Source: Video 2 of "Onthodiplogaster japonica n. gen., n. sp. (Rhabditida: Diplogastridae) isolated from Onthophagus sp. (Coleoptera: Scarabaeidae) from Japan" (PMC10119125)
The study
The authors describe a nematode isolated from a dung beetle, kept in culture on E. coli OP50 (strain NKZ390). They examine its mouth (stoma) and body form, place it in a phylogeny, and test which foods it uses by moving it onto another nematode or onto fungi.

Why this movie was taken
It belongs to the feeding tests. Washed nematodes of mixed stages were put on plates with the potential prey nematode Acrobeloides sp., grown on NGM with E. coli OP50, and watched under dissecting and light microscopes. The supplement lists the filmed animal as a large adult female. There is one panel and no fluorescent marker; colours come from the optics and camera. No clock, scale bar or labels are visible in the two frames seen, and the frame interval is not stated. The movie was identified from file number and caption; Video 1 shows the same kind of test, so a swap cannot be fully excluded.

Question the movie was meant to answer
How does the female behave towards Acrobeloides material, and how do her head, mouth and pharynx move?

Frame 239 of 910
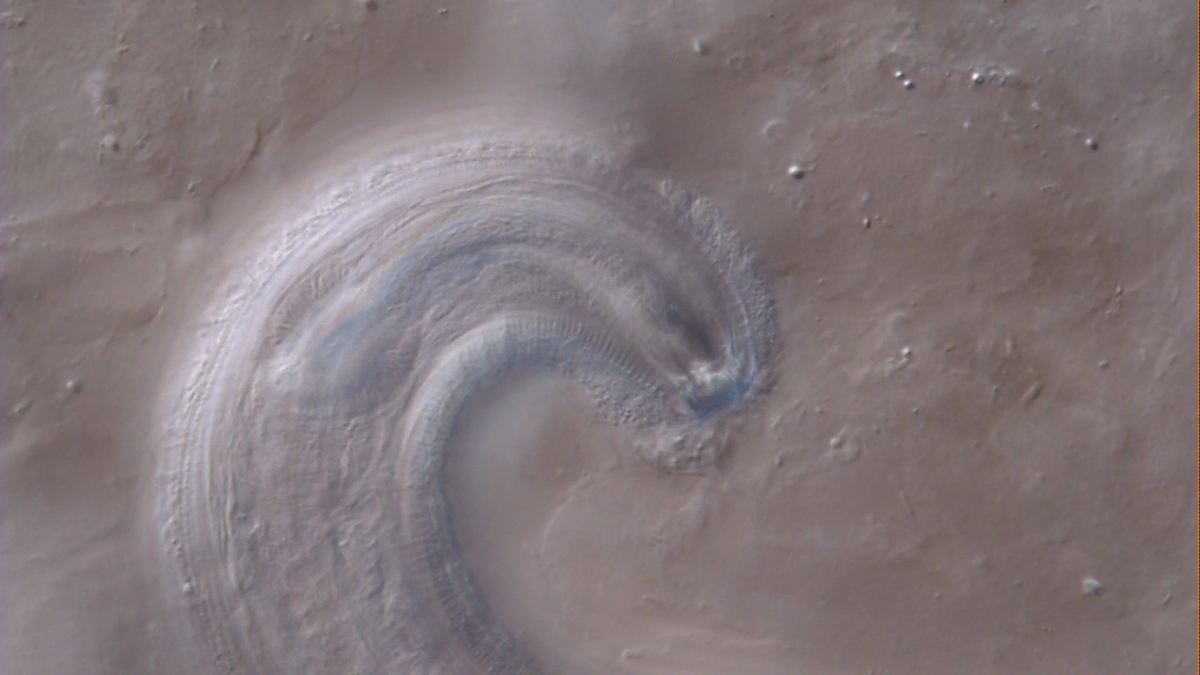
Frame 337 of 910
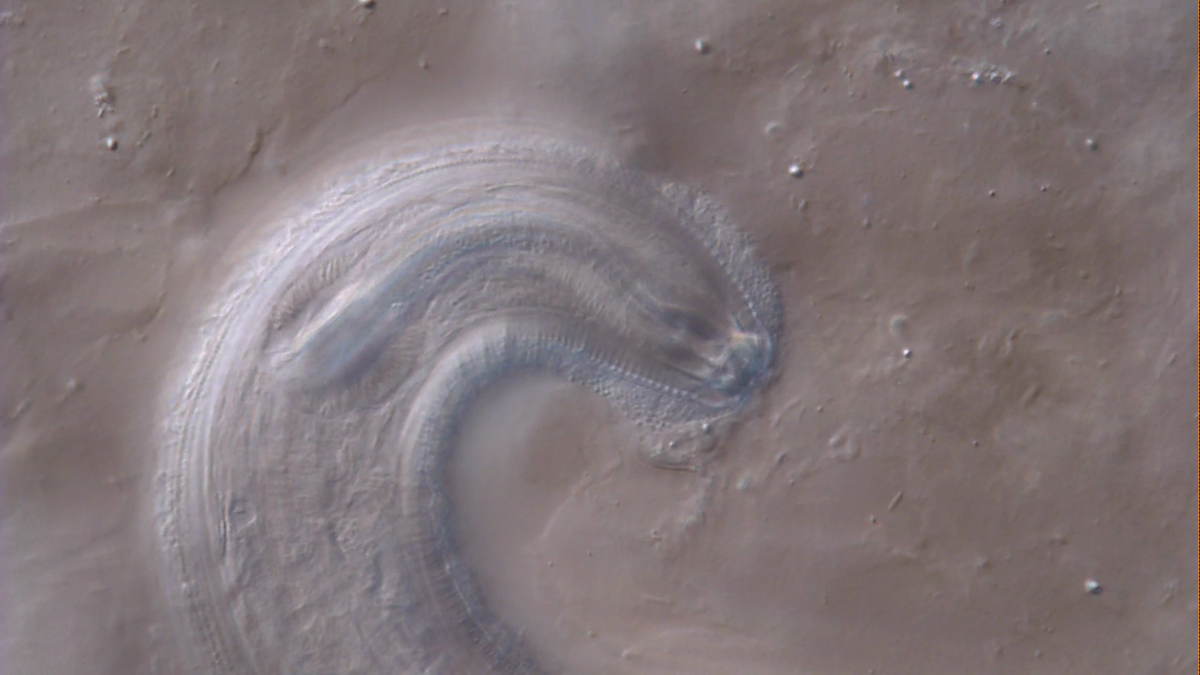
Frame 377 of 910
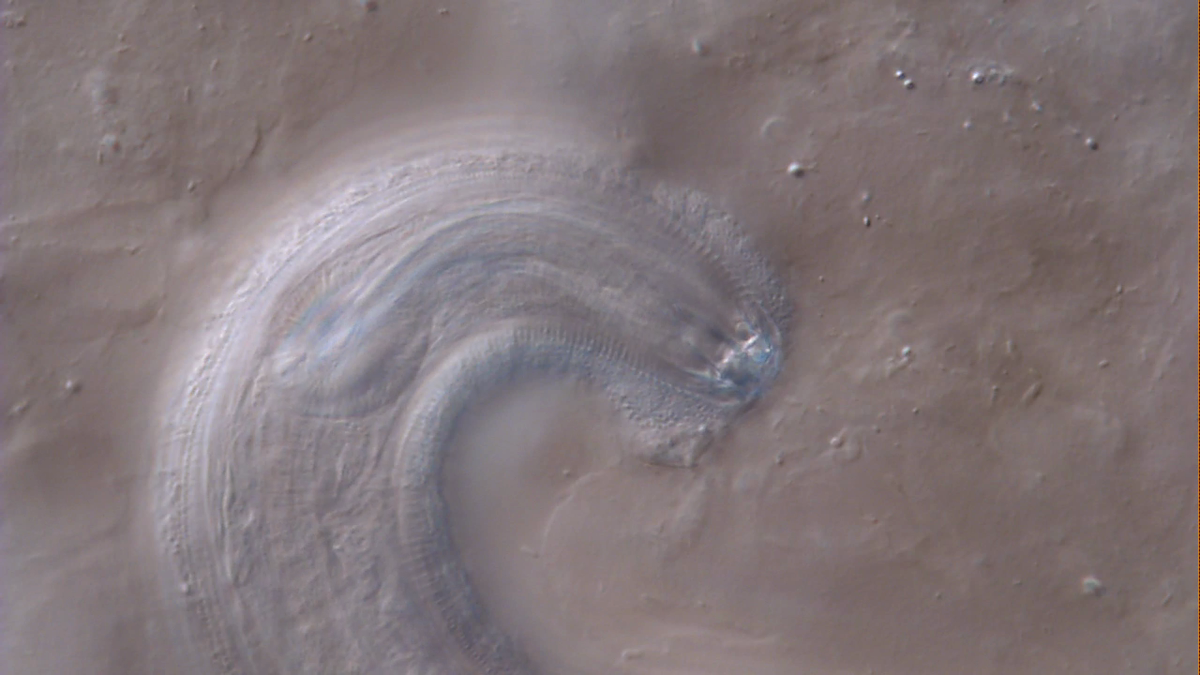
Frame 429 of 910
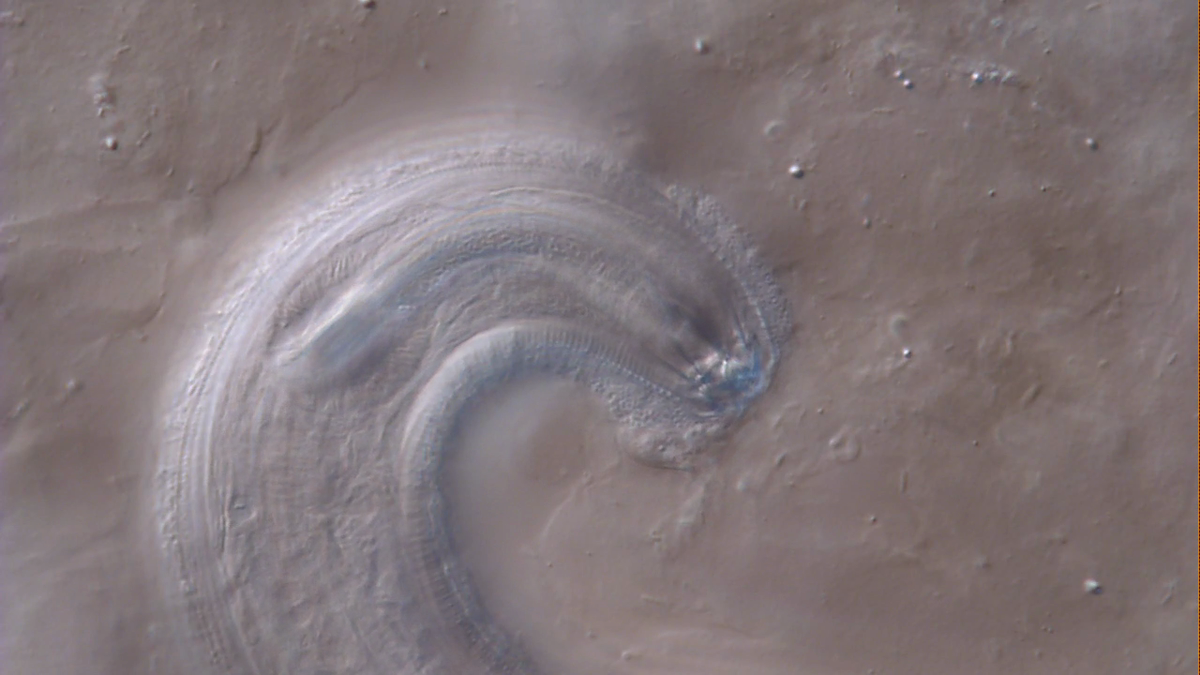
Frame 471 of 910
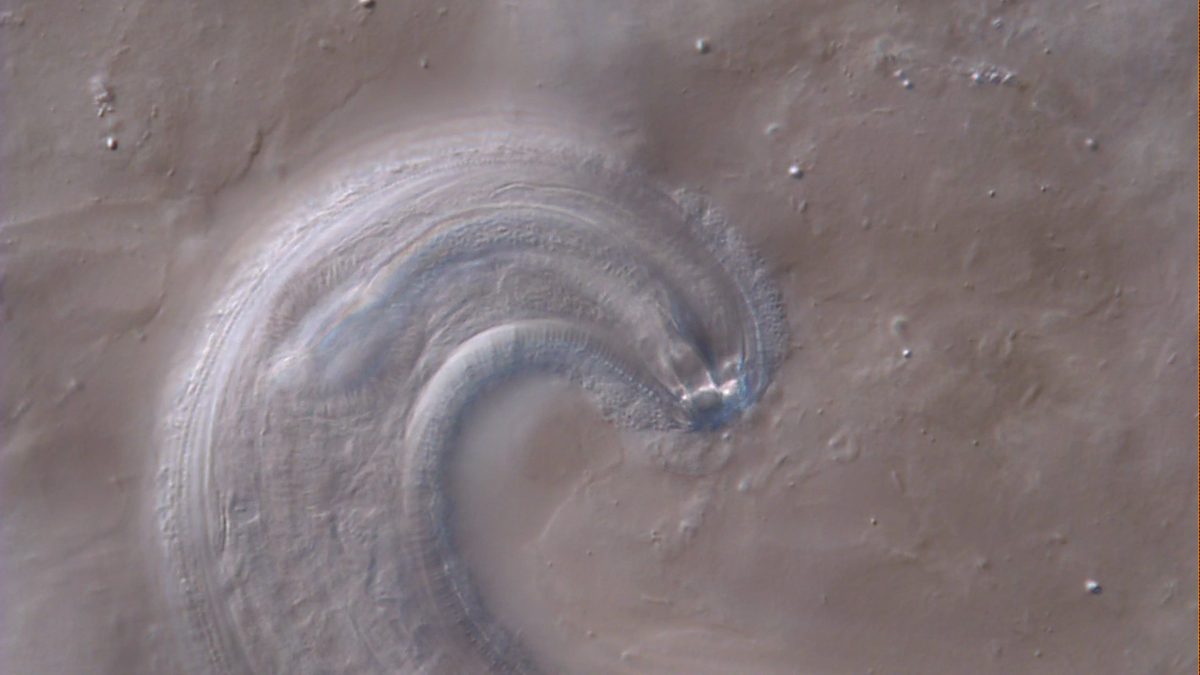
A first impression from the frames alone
Head orientation changes before the pump rhythm, and the rhythm lags on return. The notes place the outward swing of the lips from about frame 311 and the first shortened stroke near 331. Quick strokes follow (343 to 411). The lips start back from about 413, yet the stroke near 423 is still short although it deforms the prey remnant; long strokes resume only afterwards. The order suggests that loss or gain of lip contact switches the pump program, with carry-over of about one stroke. The short stroke at 423 argues against a purely mechanical account in which prey load alone lengthens each stroke. The second quick bout (about 645 to 691) also begins with the lips turned outward. With only two episodes, coincidence is possible. Lip touch or taste as the trigger is inference.

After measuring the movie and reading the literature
One fast pumping bout follows a head turn
In one of three outward head turns a feeding predatory worm switched at its next throat stroke to short, quick pumping, but the link vanishes when that single episode is left out, so a rule that the head turns first and the rhythm follows is not shown.

The female is bent over a scrap of Acrobeloides and pumps with her median bulb. The bulb changes colour as it opens, giving 35 separable strokes that match the raw frames where checked.

The general claim fails first. Of three outward head turns, only one is followed by short strokes at the next pump. Short strokes are 10 of 17 with the head out and 3 of 17 with it in, but 2 of 9 and 3 of 17 once the first bout is left out (p=1.0). No lead of head over pump is resolved, and a circular-shift test gives p=0.075.

The one episode is real. Between about 311 and 330 the head swings out by about 40 degrees. Seven strokes at 331-411 are 5.2-6.7 frames wide, against 9.8 before. The lips return from 413, the stroke at 421 is 7.3, and the next four are 10.5-14.0.

Elsewhere the order differs. At 65-112 the head is equally far out and the stroke is long, with prey tissue drawn along, though focus shifts there. Before the second bout the head is out from about 570-580, but short strokes start only at 645 and continue after the head is back. One short stroke, 201, comes with the head in. The first turn also falls in a silent pause, so the head could hardly fail to move 'first'. The supposed carry-over is one stroke of intermediate length, the one that regains the prey.

My preferred reading is that the quick strokes of this episode were made with little prey being drawn in: the five strokes at 355-411 barely move the scrap. It too depends on this episode. Across the movie, prey movement and stroke width correlate (rho 0.46), but not without the bout (0.29, p=0.14), and 8 of 13 short strokes do move the prey. Spontaneous bouts are nearly as likely.

In Video 1, three short strokes are followed by ten long ones, and many long ones show granules in the lumen. However, the head straightens at the switch, the first long stroke shows few granules, and the last shows a clear lumen. It cannot separate posture, food and state.

Seen: widths, angles and prey movement, in one animal per movie. Untested: load, touch, taste and any neural switch. The paper's text and its Figures 2, 5, 6 and 8 do not report this. The nearest paper, on Neodiplogaster, describes feeding movements that change with leaking prey, so little is left as new.

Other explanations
1. Spontaneous fast and slow pumping bouts, with head posture coinciding. For: widths serially correlated (lag-1 rho 0.69); circular-shift p=0.075; both head angle and prey movement lose their link without one bout. Against: close match of prey contact and width within 355-439. About 0.35.
2. Head turn or lip contact as a neural switch with one-stroke carry-over (the finding). For: order at 311-331 and 413-439; in Video 1 the head straightens before the first long stroke, and the last stroke (835) is still long after the head has bent back. Against: 1 of 3 outward turns; strokes 83, 201, 675 and 689; second bout starts about 65-75 frames after its turn; no lead in cross-lag; the lead at 311 lies in a silent pause when the rhythm cannot be read. About 0.12.
3. Mechanical load alone. For: many long strokes in Video 1 have a filled lumen; 421 lengthens as prey is regained. Against: short strokes 645-689 move prey; pauses change as well as strokes; long strokes with a clear lumen. About 0.08.
4. Focus or decoding artefact. Against: strokes visible in raw frames, no repeated frames, control-patch change 0.13 or less at 331-411. For: focus shifts around 75-130 (and 809-817) make strokes 83, 127 and 815 less certain. About 0.03 for the first bout.

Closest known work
Nearest: PMC4873264 (Neodiplogaster acaloleptae; passages opened). Same: describes stoma and pharynx strokes in a related predator; when prey contents leak, the stoma is held open and only the pharynx moves; movements are more active on nematodes than on hyphae. Differs: no stroke widths, head turns or order of events.
PMC5677172 (P. pacificus serotonin; passages opened). Same: pumping slows during predation, with 1:1 tooth movement, and mode switching is discussed. Differs: species; no head posture against single strokes in the passages read.
PMC12867699 (P. pacificus sensory systems; passages opened). Same: prey detected by nose contact through touch and chemical sense; states classed by velocity and pumping rate. Differs: no timing of lips against strokes within a meal in the passages read.
PMC8022940 and PMC3338501: abstract openings only.
Left as new: one episode in one Onthodiplogaster female where stroke width changes within one or two strokes of leaving and regaining prey.

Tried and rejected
Orientation as the controlling variable: loses its link without the first bout. Prey engagement as a whole-movie rule: also loses it. Lead of head over pump: flat lag curve. Bulb PCA mixed with focus drift; bright-spot head centroid focus-sensitive; first tracking script returned nothing; first Video 1 bulb window missed the bulb, redone. My earlier statement that the head in Video 1 was simply held at the prey was too simple: it stays at the prey but straightens at 143-189 and bends back by about 801-835.

